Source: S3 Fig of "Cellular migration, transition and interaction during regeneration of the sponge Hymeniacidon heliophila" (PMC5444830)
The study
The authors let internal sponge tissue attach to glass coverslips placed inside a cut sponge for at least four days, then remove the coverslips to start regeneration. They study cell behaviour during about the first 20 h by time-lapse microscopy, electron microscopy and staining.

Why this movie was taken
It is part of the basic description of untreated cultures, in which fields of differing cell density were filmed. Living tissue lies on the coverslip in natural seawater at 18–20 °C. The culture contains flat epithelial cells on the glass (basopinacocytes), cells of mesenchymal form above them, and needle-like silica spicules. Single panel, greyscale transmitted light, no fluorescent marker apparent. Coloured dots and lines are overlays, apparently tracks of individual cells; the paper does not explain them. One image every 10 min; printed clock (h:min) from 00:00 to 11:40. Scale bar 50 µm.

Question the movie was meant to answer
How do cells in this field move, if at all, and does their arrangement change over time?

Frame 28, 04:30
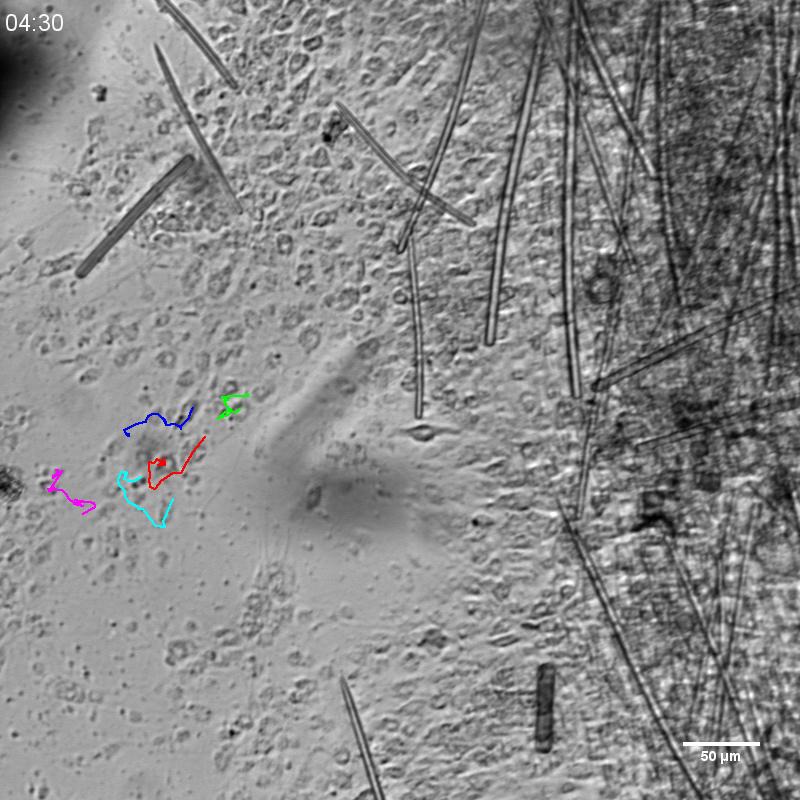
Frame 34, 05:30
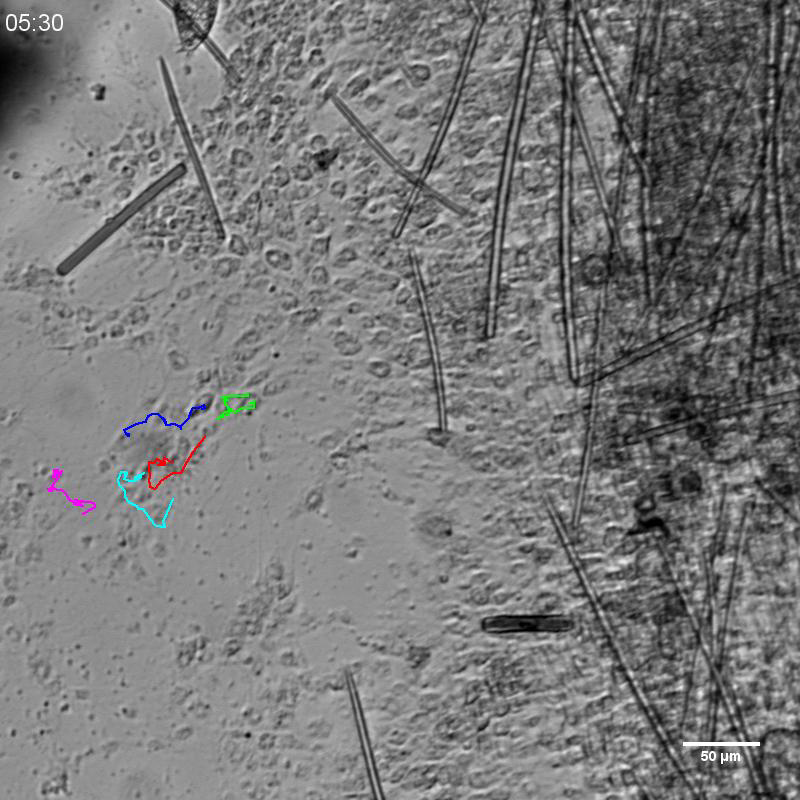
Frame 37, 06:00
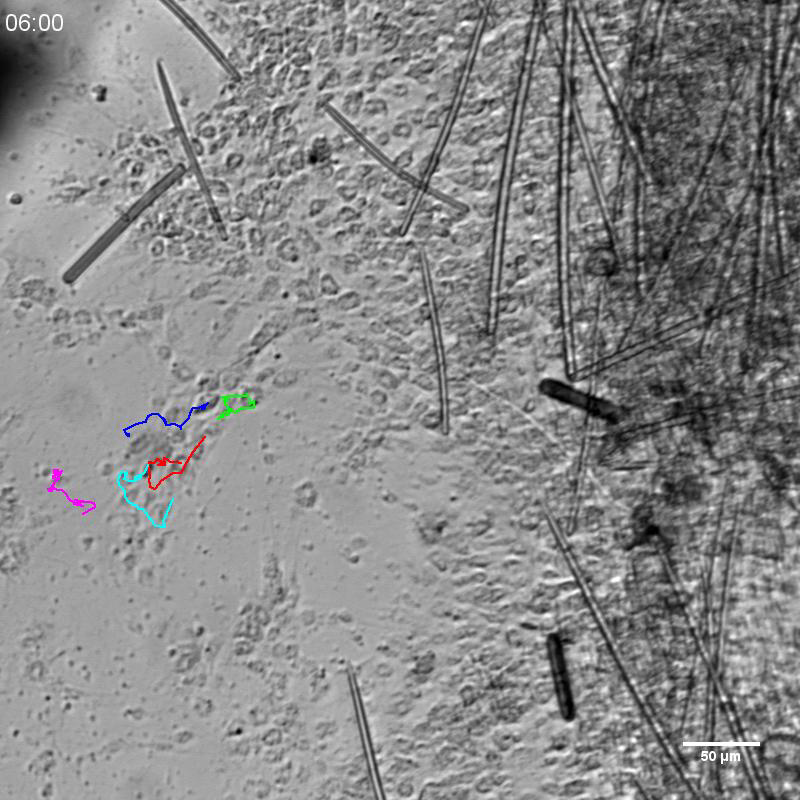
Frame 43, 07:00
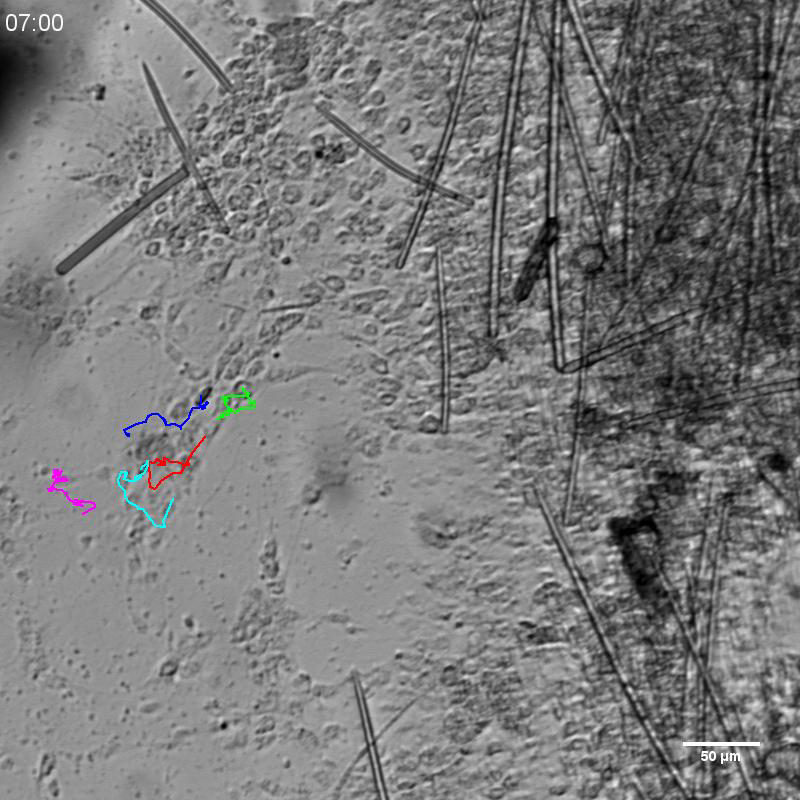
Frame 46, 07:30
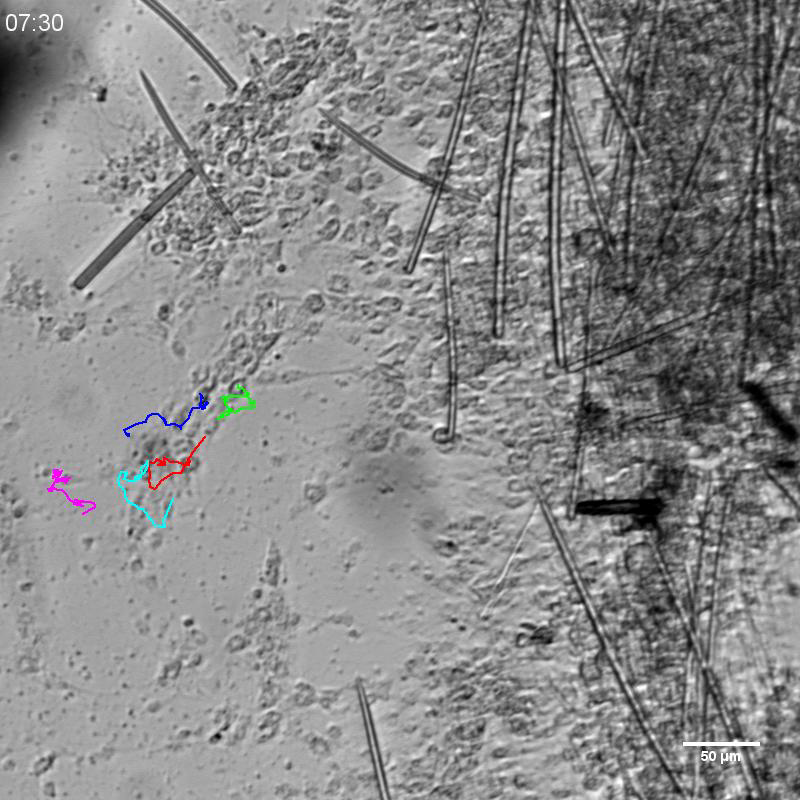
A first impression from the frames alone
A scattered cell field breaks up into clumps, files and bare patches, like a tissue dewetting from glass. Seen: rounded cells spread fairly evenly until about 04:30 leave a widening bare belt. They end as compact clumps and one-to-two-cell-wide rows, while small specks remain on the cleared ground. Established: dissociated sponge cells reaggregate, and cell layers of other animals can dewet when cell-cohesion and contractility outweigh adhesion to the substrate. Inference: this attached tissue may cross a similar threshold without being dissociated, which would make it a state change of the whole layer rather than chance encounters. Declining health or rounding could look similar.

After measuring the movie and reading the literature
Sponge cell layer opens gaps and clumps
In one recording of a regenerating sponge culture on glass, scattered cells draw together into clumps and rows within hours and leave smooth-edged clear patches dotted with fixed specks, a change the authors already show and mark up for this same recording.

First, the limits. This is one recording. Nothing in it measures force, adhesion or viability, no marker separates the flat basopinacocytes from the cells above, and I did not track cells with gap edges. The dewetting mechanism is therefore untested.

The change itself is there. Rounded cells that lie apart early end in compact clumps and narrow rows, with smooth-edged clear patches between. Ground more than about 16 um from cell-sized texture rises from 0.4% to 5-10%, above static scatter at equal cover in 15 of 15 frames. The rise is not steady: it peaks at 9.7% and ends at 7.1%. The upper region shows no net clearing, and a neighbour count failed to detect the visible clumps.

Two parts of the first account are wrong. Clearing does not start at 04:30: the belt's bare fraction goes from 0.13 to 0.31 by 02:30, and the lower clump is plain by 03:10. Nor is the even field a starting layer. Movie S8 is the same recording, matched at 5 of 5 times, with S3 frame 1 equal to S8 frame 30. The preceding 290 minutes show a flat sheet with few cells on top, patchier than random (25% void against 14%), which then filled before clearing again.

The best explanation is clustering by migration while the basopinacoderm also breaks up and joins the clumps. In this field that rests on appearance and on the paper's own reading. Specks on cleared ground resemble the collagen footprints stained in Fig 13, and 40-52% match in frames 1-24 against 10-17% by chance; but S8 frames 5 and 8 gave 0% and 4%, so their early history is uncertain.

Dewetting could still describe the smooth concave edges, and S1 retracts with a hole. Adhesive crawling and declining health are not excluded either, since I simulated no crawling and no viability dye was used.

By eye, 1 of 4 independent fields opened, S7, repeats the gaps and clumps. S2 is too short, and S10 is too crowded to be a control.

The paper already reports this. Fig 7 shows this movie's clumps and rows, Fig 11F-K colours the gaps in this field, and Fig 11A-E circles gaps in another. What is left is a measurement, the identity of two supplementary movies, and an untested physical name, so I score it low.

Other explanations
1. Active dewetting, a contractile layer crossing an adhesion threshold (about 15% as the cause; it may also be a physical description of the best explanation). Needed tests, none possible here: traction force, contractility or adhesion changes, hole-growth law. For: concave edges, strands, retraction with a hole in S1. Against: rounded cells are separate, not a film; no abrupt onset; the covered state was itself transient.
2. Independent crawling with sticking (about 10%). For: wandering tracks; the paper describes stochastic migration then joining the nearest cluster. Against: shared smooth edges. My null is static scatter, not simulated adhesive crawling, so it does not exclude this.
3. Failing health, rounding or detachment (about 8%). For: apparent cover and peak count fall, frame-to-frame change declines, no viability dye. Against: cells gather visibly, and the authors report later epithelialisation and sponge formation in such cultures.
4. Focus, drift or lighting (about 2%). Against: late fixed specks and clumps plain by eye.

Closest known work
PMC5444830 (opened; source paper) is the nearest: same field, clumps, growing gaps and footprints, explained by migration, cell density and epithelial-mesenchymal transition. Left as new: only the numbers here, the S3-S8 identity, and an untested wetting description.
PMC8380372 (opened, keyword passages only): dissociation and reaggregation in the sponge Oscarella lobularis; shares lost and regained adhesion, but uses dissociated buds, with no gap opening in an attached layer in the passages seen.
PMC11378474 (not opened, search abstract): epithelial monolayers wet or de-wet on substrates; not sponge.
PMC11908352 and PMC12442610 (not opened, search abstracts): active wetting in breast-derived cells.
No sponge dewetting paper came up in the searches, which match open titles and abstracts only.

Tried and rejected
Phase correlation for drift (spurious late values). Peak-based neighbour counts (below null throughout and blind to visible clumps). Texture bare fraction over all regions (clear in the belt, not in the upper region). First S8 matching gave no output; the second placed its template outside the frame (best r 0.11); the corrected match gave 0.98-1.00. Not done, and no analysis calls remain: hole-growth law, edge speed, cells tracked with gap edges, simulated crawling, measured clustering in S7, opening Figs 6, 9 and 12.

